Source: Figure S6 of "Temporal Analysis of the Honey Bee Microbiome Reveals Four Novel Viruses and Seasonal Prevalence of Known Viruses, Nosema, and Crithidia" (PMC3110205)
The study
The authors sampled 20 colonies of a migratory US beekeeping operation over 10 months and surveyed their viruses, bacteria and parasites with a microarray, PCR, quantitative PCR and deep sequencing. They also cultured a trypanosomatid parasite, Crithidia mellificae strain SF, from the dissected intestines of honey bees from a San Francisco colony.

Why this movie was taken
It is part of the basic description of the cultured parasite. Live, untreated parasites were filmed by light microscopy on a Leica DM6000 with a 100x objective and a Hamamatsu C4742-95 camera. The parasites were grown in a brain-heart-infusion-based medium at 27 °C. The image is a single greyscale panel without a described stain or fluorescent marker. No clock or scale bar is visible in the frames supplied, and the frame interval is not stated. The file has many repeated frames (2461 frames). Figure S7 has the same caption.

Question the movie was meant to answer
What does the living parasite look like, and what, if anything, does it do over time in terms of shape and position?

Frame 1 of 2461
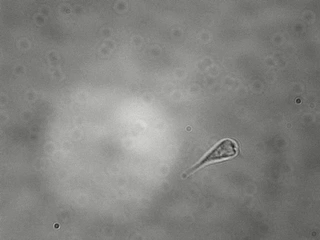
The system is a single living trypanosomatid, a flagellate parasite of the honey bee gut, here growing free in rich medium without host tissue. Later taxonomic work moved strain SF to *Lotmaria passim*, whose cells can be teardrop-shaped with a drawn-out posterior extension. In trypanosomatids generally, a cage of microtubules under the membrane holds the cell shape, and one flagellum leaves a pocket at the anterior end. Its beat usually travels from tip to base, pulling the cell flagellum-first; in the bee, the flagellum can also anchor the parasite to the gut lining. The kinetoplast, the DNA of the single mitochondrion, sits near the flagellum's base.

This cell has a broad, blunt end packed with granular cytoplasm and narrows into a long, thin tail ending in a small knob. The broad end is probably anterior, and the dark-edged notch there may be the mouth of the flagellar pocket. No flagellum can be traced beyond the body, so it may be short, out of focus or blurred by beating, and this polarity remains provisional. Without stain, the nucleus and kinetoplast cannot be identified.

The body is straight and well defined, but one frame cannot show whether it is motile. The movie asks whether the untreated cell swims, turns or bends, and whether its teardrop shape persists.

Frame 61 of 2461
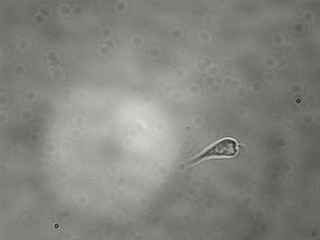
The parasite is alive and beating a short flagellum, but it turns and flexes in place instead of swimming away. A fine filament now emerges from the notch at the blunt end and points in different directions from moment to moment. This supports the notch as the flagellar pocket opening and the blunt end as anterior, settling the polarity left provisional earlier. The images are too widely spaced to show which way the bending wave travels.

The blunt end barely moves while the tail swings gradually to one side and the body gains a slight curve. The tail knob also blurs, probably because it tilts out of focus rather than swelling. Uneven force from the beat, with drag on the long tail, could produce this pivoting. The short projecting flagellum may give little thrust, or the anterior end may be lightly stuck to the glass; the frames cannot separate these. The teardrop persists, consistent with a microtubule cage that is flexible but shape-holding.

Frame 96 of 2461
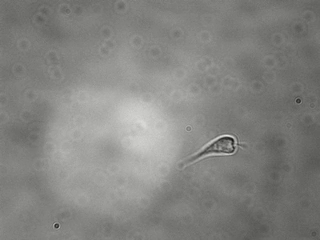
The parasite keeps beating its flagellum but gains almost no ground. The flagellum lies to either side of the cell's axis at different moments, and in several views, including this one, it spreads into a small fork where it leaves the notch. The fork is probably one flagellum blurred between the two extremes of its stroke, since other moments show a single filament. A second, new flagellum, which trypanosomatids grow before dividing, cannot be ruled out.

The whole cell shifts slightly sideways and a little backward, much less than its own width, while its heading hardly changes. The blunt end moves with the rest, which weakens the idea that it is firmly stuck to the glass, though a loose or flexible attachment remains possible. Little net thrust from a short flagellum, plus slow drift of the medium, would also fit. The teardrop body and slightly curved tail persist, so the beating is not visibly reshaping the cell.

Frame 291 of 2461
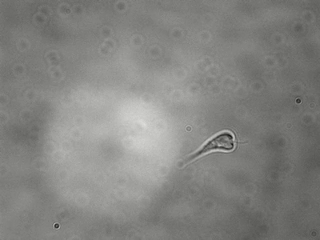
The parasite keeps beating in place, then late in the interval swings its flagellated anterior end sideways while the tail knob hardly moves. The body bends a little more as it does so. Earlier the tail swung around a nearly still blunt end, so a fixed anterior anchor now looks less likely. The tail could be lightly stuck, or drag on its length could make it lag behind the force at the front.

The flagellum appears as a single filament, disappears, shows as a dark spot at the notch, forks and is a single filament again. This favours one beating flagellum over two, though a short second one remains possible. The spot may be the flagellum pointing along the line of sight, suggesting some out-of-plane movement.

After the swing, the notch looks deeper and the granules rearranged, probably because the cell rolled slightly about its long axis. The teardrop persists, consistent with a cytoskeleton that bends elastically without being remodelled.

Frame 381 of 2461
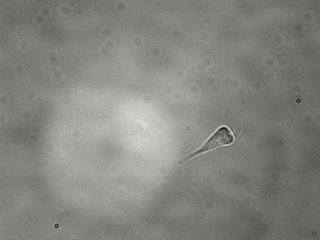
The parasite keeps beating its flagellum without swimming off, but the beat now seems to rock and roll it. The anterior end drifts sideways in small, uneven steps, toward the side where the flagellum mostly lies. The tail rocks a little and then swings the same way at the end, so a firm tail anchor, suggested earlier, now looks less likely. A lopsided stroke could turn the front first and leave the tail lagging in the viscous medium, although slow drift may contribute.

The curve in the body flattens out, the tail's edges sharpen, and the deep notch becomes a broad, nearly flat anterior face. A roll about the long axis would explain all three by changing the viewing angle, although elastic recoil of the microtubule cage may also help straighten the body. The flagellum goes from a single filament to faint, paired streaks swept to one side, still best read as blur from one beating flagellum.

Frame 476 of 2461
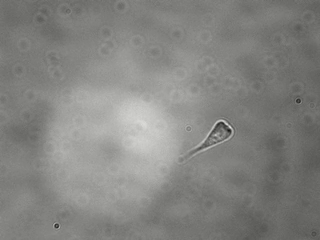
The parasite is still turning itself rather than travelling, and now its two ends move at different times. The tail knob shifts slightly sideways first and then stays almost still, while the anterior end keeps swinging the same way in small steps. The cell therefore pivots near its tail by only a few degrees and gains almost no forward ground. For part of the swing the flagellum is swept toward the side the front is turning to, which supports the lopsided-stroke explanation. A weak, intermittent tail contact could also create this pivot, but viscous drag on the tail remains sufficient.

Later the flagellum disappears from view as the broad anterior face narrows and a dark spot appears at one side of it. The parasite probably rolled, carrying the flagellum out of the focal plane; a pause in beating cannot be excluded. The slight curve returns to the body while the teardrop persists, so its earlier straightening was reversible, through rolling, elastic bending or both.

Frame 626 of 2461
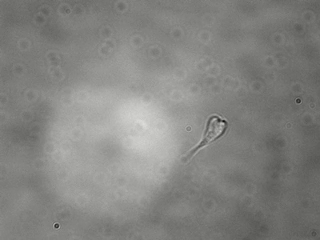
The parasite turns by about ten degrees in a steady swing, then part way through abruptly changes how it lies in the focal plane. Its anterior end moves sideways throughout, and the tail knob stays nearly still until late, then shifts the opposite way. The turning point therefore seems to move from near the tail into the body, which is expected of a free cell turned by force at its front and further weakens the idea of a tail anchor.

Just past the middle of the interval, within one or two images, the bright rim fades, the dark cytoplasm turns pale and granular, and the notch deepens between dark spots. The cell flips back briefly, then stays that way. Out-of-focus particles elsewhere on the glass look unchanged, so the microscope was not refocused: the front itself probably rolled or moved in depth. The slightly shorter visible body also fits a tilt.

The flagellum returns as faint streaks, extends toward the side of the turn, then appears once as an isolated dark dot ahead of the front and later as short forked traces. The dot is probably a flagellum pointing along the line of sight, so the beat also has an out-of-plane part. The body plan persists and nothing shows division.

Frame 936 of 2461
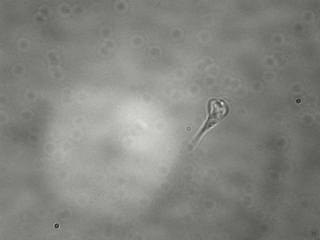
The parasite now makes real headway for the first time, moving flagellum-first by roughly a quarter of its own length. It does not go straight: it also slips sideways about half as far, so its path runs oblique to its axis. It turns by about twelve degrees over the first half, gives a few degrees back, then holds its heading while front and tail advance together in small steps. Both ends moving forward argues against a lasting anchor at either one. A tip-to-base beat pulling the cell would fit the forward part, though the wave itself cannot be resolved and local flow could contribute.

The flagellum shows repeatedly in the first half, as short forks and then faint streaks on the side the front is turning toward. It is mostly lost later, so beating cannot be followed throughout.

The notched anterior face gives way to a rounded outline, a bright spot appears inside, and the tail knob softens. The parasite probably rolled or tilted further, turning the pocket opening out of view. The bright spot could be a refractile granule or a lens effect of the curved cell, and cannot be identified as an organelle. The teardrop still persists, so advancing has not required remodelling.

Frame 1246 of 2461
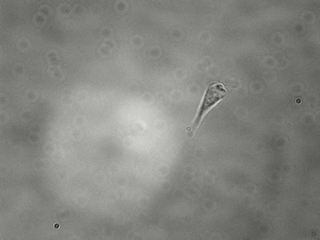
The parasite keeps advancing flagellum-first, but only by about a sixth of its length, and it slips sideways by nearly the same amount. Its path is therefore oblique, and pulling along the axis cannot account for all of it. The body turns several degrees as the tail lags, then comes back and restores its original heading. Rocking around such a path fits an uneven force at the front with the tail trailing in viscous medium.

The flagellum is hidden at first, then reappears as a faint filament, a narrow loop or fork, and a filament again. It now projects steeply to the side opposite the slip. A sideways stroke there could push the cell away from it, but the cell slipped the same way earlier, when the flagellum mostly lay on the other side, so local flow probably contributes too. Out-of-focus particles on the glass stay in place, which rules out movement of the stage.

The bulbous front with its abrupt neck becomes a smoother wedge, with dark spots near the flagellum's exit and clearer granules behind. Continued rolling of an uneven or flattened body, perhaps with a return toward the focal plane, explains this best; some elastic shape change remains possible.

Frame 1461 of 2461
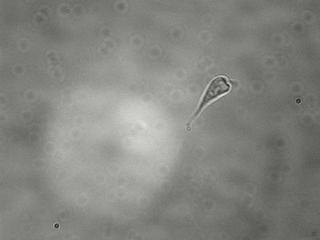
The parasite keeps pulling itself slowly flagellum-first, advancing by roughly a seventh of its length while turning about ten degrees, now with little sideways slip. It turns toward the side where the flagellum projects, which fits a lopsided stroke that steers as it pulls. The flagellum alternates between a single filament at changing angles and a short fork, then ends as a brief blur, so beating probably continues throughout.

Early on, the wedge-shaped front becomes rounded and heart-shaped, its bright rim returns, and the flagellum emerges beside a clear notch that then persists. A roll and a return toward the focal plane, bringing the pocket opening back into profile, are the likeliest causes, although elastic bending may contribute.

The small ring that the tail tip passes is neither part of the cell nor an object in the medium: it sits at the same place in the companion film of another cell, so it is a mark in the optics. It is only a landmark, and the tail's passage over it says nothing about attachment. The teardrop body persists.

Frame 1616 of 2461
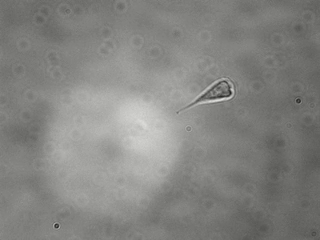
The parasite stops making headway and turns in place, changing its heading by roughly twenty degrees. Its tail sweeps away from the fixed ring by about a quarter of the cell's length, while the anterior end moves less and the opposite way. The pivot therefore lies inside the broad front part, where viscous drag is probably greatest. This fits a twisting force from the lopsided beat better than a simple pull along the axis, though loose contact of the front with the glass is possible. The freely sweeping tail again shows no anchor.

The flagellum begins as a blur on the side the front turns toward, then becomes hard to see apart from thin arcs along the anterior face. Twice late on it flashes out again as a filament ahead of the notch, and each time the front kicks back about four degrees, then returns by slightly more once the filament is gone. The flagellum is therefore still making occasional strokes, probably lying folded along the front between them.

Partway through, the tail's blurred knob sharpens to a small dark tip, and later the notch becomes shallower. The cell probably tilted and rolled, so the knob's apparent size partly reflects focus. The teardrop persists.

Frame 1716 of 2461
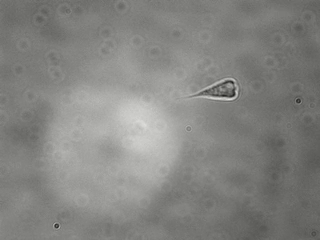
The parasite keeps turning in place, changing its heading by roughly another fifteen degrees in the same direction as before. Its tail again sweeps away from the fixed ring while the broad front hardly shifts, so the pivot remains in the front part, where drag or loose contact with the glass could hold it.

The turn is broken by three quick kicks. Each time the flagellum flashes out as a thin filament, pointing ahead or toward the ring's side, and the front jumps four to six degrees the other way, then swings back as soon as the filament is gone. The front thus moves away from the flagellum as it swings out, which fits recoil from a sideways stroke, and returns as the flagellum swings back. Between kicks only a short stub shows, at the anterior corner away from the ring, so the flagellum probably lies folded back there. In *Leishmania*, an asymmetric base-to-tip beat turns the cell, whereas the symmetric tip-to-base beat drives it forward (PMC7595685); a similar turning stroke is likely here, though the wave is not resolved.

Late on, the tail tip fades while the anterior granules and notch stay sharp. The tail probably tilted out of the focal plane rather than retracting. The teardrop shape persists.

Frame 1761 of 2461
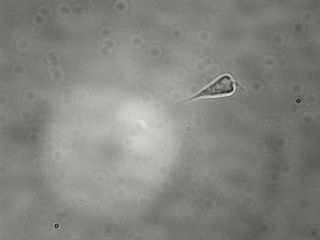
The parasite holds its heading within a couple of degrees for almost the whole interval, then kicks round by about eight degrees between the last two images, the largest single jump so far. The tail swings back toward the fixed ring while the front shifts the opposite way, so the pivot still lies inside the body and the cell makes no clear headway. The kick undoes part of the two previous turns, so the cell is not locked into circling one way.

The flagellum is hard to see during the quiet phase, then reappears with the kick as a thin filament extended toward the ring's side, opposite to the front's movement. This repeats the pairing seen before: the flagellum swings out and the front recoils. The stillness before it also shows that the cell does not turn by itself when no stroke is made, as expected in a viscous medium where inertia is negligible. The swing itself fell between two images.

The notch becomes shallower and the far tail stays faint, suggesting slight roll and continued tilt. The teardrop persists.

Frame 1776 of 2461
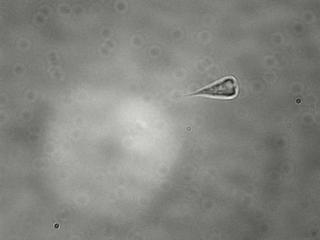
The parasite reverses again, turning by roughly ten degrees and cancelling most of its last swing. The tail moves away from the fixed ring while the front shifts slightly the opposite way, so the pivot stays within the body. Most of the turn comes early; the cell then nearly holds its heading and edges forward only slightly.

As the turn begins, the flagellum switches from the ring's side of the axis to the other side, while the front moves toward the ring. These opposite movements support the recoil idea, with the front pushed away from the flagellum's stroke, but several beats could fall unseen between views. The flagellum then vanishes as rotation slows. It may have paused, which would fit the immediate loss of turning in a viscous medium, or left the focal plane.

A faint spot at the tail end is probably the terminal knob returning toward focus, so the tail had likely tilted rather than shortened. The teardrop persists.

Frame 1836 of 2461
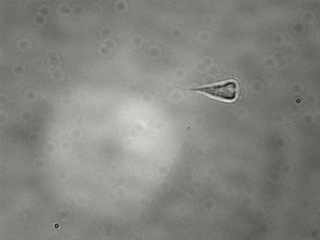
The parasite keeps turning in place, with two quick kicks backward on the way, and ends roughly ten degrees from its starting heading. The first kick, at the start, is only a few degrees; the second, near the end, is about eight. After each, the front swings back farther than it had kicked, so every stroke-and-return leaves the cell turned a little further. The tail mirrors these moves, the pivot remains inside the body, and the cell gains no clear ground.

The flagellum gives the recoil idea its best support yet. At the second kick it extends toward the ring's side as the front swings away from the ring. In the next images it points to the other side, then folds back to a short stub at that corner, while the front swings toward the ring. The front thus goes one way whenever the flagellum sweeps the other, although the wave along the flagellum is still unresolved.

The anterior end becomes more symmetrical around its notch and the tail knob sharpens to a bright spot, probably through rolling and tilting. The teardrop persists, so these reversals required no lasting remodelling.

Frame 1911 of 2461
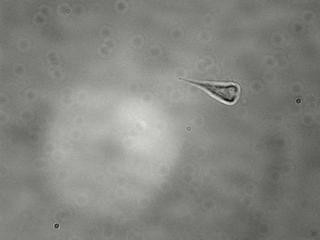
The parasite turns in place again, by about fifteen degrees, with one small kick back near the start. Its tail sweeps away from the fixed ring, slows midway and quickens at the end, while the front shifts slightly toward the ring. The pivot stays inside the broad anterior part, with almost no forward travel.

At the kick the flagellum extends toward the ring's side and the front recoils about four degrees; in the next image it is folded to the opposite corner and the front has swung back by about seven. After that only a short stub shows at that corner, yet the turn continues. A cell this small stops almost at once when thrust ends, so the folded flagellum is probably still beating along the side or out of focus. A faint free particle just ahead of the front wanders without being carried along, so steady local flow is a less likely cause.

The tail's faint, seemingly detached knob becomes a sharp dark tip on a continuous tail, showing that the tail had tilted rather than shortened. The anterior end grows lopsided and its notch shallower, probably through rolling with slight bending; the teardrop persists.

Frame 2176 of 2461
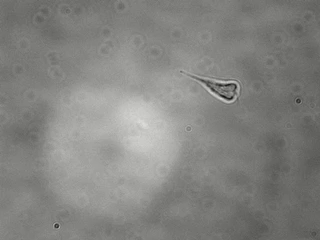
The parasite finishes its turn in place, stalls, then kicks back. Its tail sweeps away from the fixed ring, carrying the heading about fourteen degrees ever more slowly, until it almost stops. Near the end the front jumps about seven degrees the other way between two successive images, far faster than the preceding sweep, and then holds the new heading. The tail moves opposite to the front each time, so the pivot stays in the broad anterior part and the cell gains no clear ground. A faint free particle ahead of the front wanders in place for the first part of the sweep, giving no sign of steady flow.

The flagellum fits the recoil idea at both phases. Early on, only its stub shows, at the anterior corner away from the ring, while the front creeps toward the ring. At the jump it is suddenly extended on the ring's side as the front moves away. This time it does not return at once but stays folded back on the ring's side, and the front does not swing back either.

The notch sharpens where the flagellum reappears, suggesting a slight roll. The tail tip stays crisp, so the tail now pivots mostly within the focal plane, and the teardrop persists.

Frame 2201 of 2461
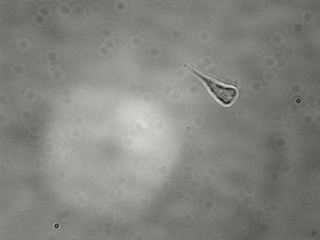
The parasite reverses once more, turning by about thirteen degrees and more than undoing its brief swing back. Its tail moves away from the fixed ring in uneven steps, nearly pausing midway, while the front shifts a little toward the ring. The pivot stays inside the broad anterior part, and the cell makes no clear headway.

This reversal is spread over several images, so the flagellum's return sweep can be followed. It starts folded on the ring's side, rises to point ahead as a curved filament, crosses the front as a short blurred or forked trace, and ends folded at the corner away from the ring, where only a faint line remains. The front turns toward the ring over the sweep, most clearly at its start and end, opposite to the flagellum's motion. The direction in which the flagellum sweeps, rather than the side on which it happens to be seen, therefore goes with the turn, as recoil requires. The strong curvature fits a bending recovery stroke, although this is inferred from a few images.

The notch gives way to a flatter face and the tail tip softens, probably through rolling and tilting. The teardrop persists.

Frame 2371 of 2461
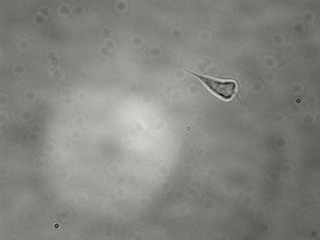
The parasite holds its heading within a few degrees for most of the interval, but breaks this with two quick kicks of about eight degrees and then a final turn of about ten that is not undone. In each, the front jumps away from the fixed ring and the tail moves the other way; after the first two it swings fully back within one or two images. The pivot still lies inside the body, and the cell gains no clear ground.

The flagellum is visible at all three events and hidden between them. It rises from the corner away from the ring, extends ahead or toward the ring's side as the front recoils, and in the first two sweeps back across the front as the cell returns. In the last it remains extended on the ring's side and the heading stays changed. The two strokes that retraced themselves left almost no net turn, whereas the one caught halfway did, as expected where viscosity dominates.

The tail loses its sharp knob and fades, probably by tilting out of focus rather than shortening. The anterior face becomes squarer, consistent with rolling, while the teardrop persists.

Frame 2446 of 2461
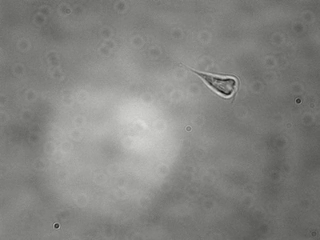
The parasite almost stops turning, holding its heading within a few degrees. It gains no forward ground and shifts slightly sideways, away from the fixed ring, with a trace of backward slip. The flagellum stays on the ring's side whenever it is clear, first angled forward, then curved back along the anterior face, then alternately hidden and visible at changing angles, and finally swept back again. It still moves, but it is never seen sweeping across the front, and the kicks that went with such sweeps are absent. Small movements on one side that retrace themselves would give little net rotation in a viscous medium. The slight sideways shift fits weak thrust from a flagellum on that side, although local flow could explain it too.

The terminal knob reappears on the tail early on and stays visible, supporting tilt rather than retraction as the reason it faded. The squarer face regains its notch, and the granules look rearranged, probably through a slight roll. The teardrop persists, with no sign of division.

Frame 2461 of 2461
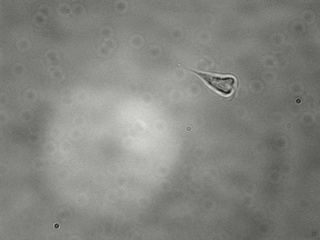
The parasite ends the movie almost stationary, keeping its heading and slipping by only one or two percent of its length, partly tail-first and partly sideways. The tail knob shifts back steadily and a little more than the front, while turning from a dim end into a small bright spot. The tail is therefore probably levelling into the focal plane, so part of the apparent shift may be tilt rather than travel. The flagellum stays swept back along the anterior face on the fixed ring's side, changing from a single trace to short, paired streaks. This fits a small ongoing beat with almost no net thrust, although beating is not resolved and drift could cause the slip.

The notch and granules change little, so little rolling is evident. Across the movie, this untreated cell slips sideways, then advances slowly and obliquely through about its middle third, then mostly pivots with quick kicks and returns. It keeps its teardrop shape without visible division or lasting remodelling.

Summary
This single trypanosomatid is driven by a short flagellum, extending about a quarter of the body length, from a notch, probably the flagellar pocket, at its broad anterior end. Its teardrop shape is probably held by a microtubule cage under the membrane, as known from related parasites. Up to frame 626 the cell rocked and turned while slipping sideways by about a third of its length with almost no forward gain. From about 561 to 1246 its front looked pale and the body slightly shorter, probably because it rolled and tilted in depth. Between 626 and 1461 it advanced flagellum-first by a little over half its length, slipping sideways about a third. After 1461 it pivoted in place. It turned roughly 40 degrees between 1616 and 1911, interrupted by quick kicks of four to nine degrees: the flagellum swung out, the front jumped the other way, and the front returned as the flagellum swept back. It ended nearly still, with its flagellum swept back at frame 2461. Times are frame numbers because the real interval is unknown.

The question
The movie largely answers the question. The living parasite is a teardrop with a granular, notched anterior end, a short flagellum and a long, thin tail with a small terminal knob. Frames 1, 476, 1616, 1911 and 2461 show that this plan persists, while the anterior outline, tail tip and visible length vary, probably through rolling, tilting and slight bending. The heading ranges over about 100 degrees and ends nearly 50 degrees from its start, and the cell moves roughly one body length. It neither divides nor visibly remodels. Particles on the glass stay put, so the stage did not move, but local flow is not excluded for the slow slip. Real speeds and the direction of the bending wave remain unknown, and one cell cannot represent the culture.

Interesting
1. The parasite's late turns come with discrete strokes (1636–2371). Wherever the flagellum could be read in successive images, it swept one way and the front turned the other, whichever side it was seen on. I am confident of this recoil pattern. In *Leishmania* an asymmetric base-to-tip beat turns the cell and a symmetric tip-to-base beat drives it forward (PMC7595685), so this cell may have switched from a pulling beat to a turning one after about 1461; that is a guess. High-speed filming of the flagellum with tracer beads would show the wave direction and test for flow.

2. The flagellum sometimes looks forked or paired (96, 1246, 2461). Blur from one beating flagellum is likelier, since the strokes show a single filament, but a short new one before division is possible. Confidence is moderate. Fast imaging, or fixation with flagellar and kinetoplast DNA labelling, would decide.

3. The tail ends in a knob that alternately appears as a swelling, a sharp dark tip or a faint spot (1, 1616, 2461). It could be a real terminal specialisation or a focus effect on a tapered tip. I am confident that tilt alters its appearance, but unsure of its structure; the tail swept freely and nothing showed lasting anchoring. Focus series and electron microscopy would test this.

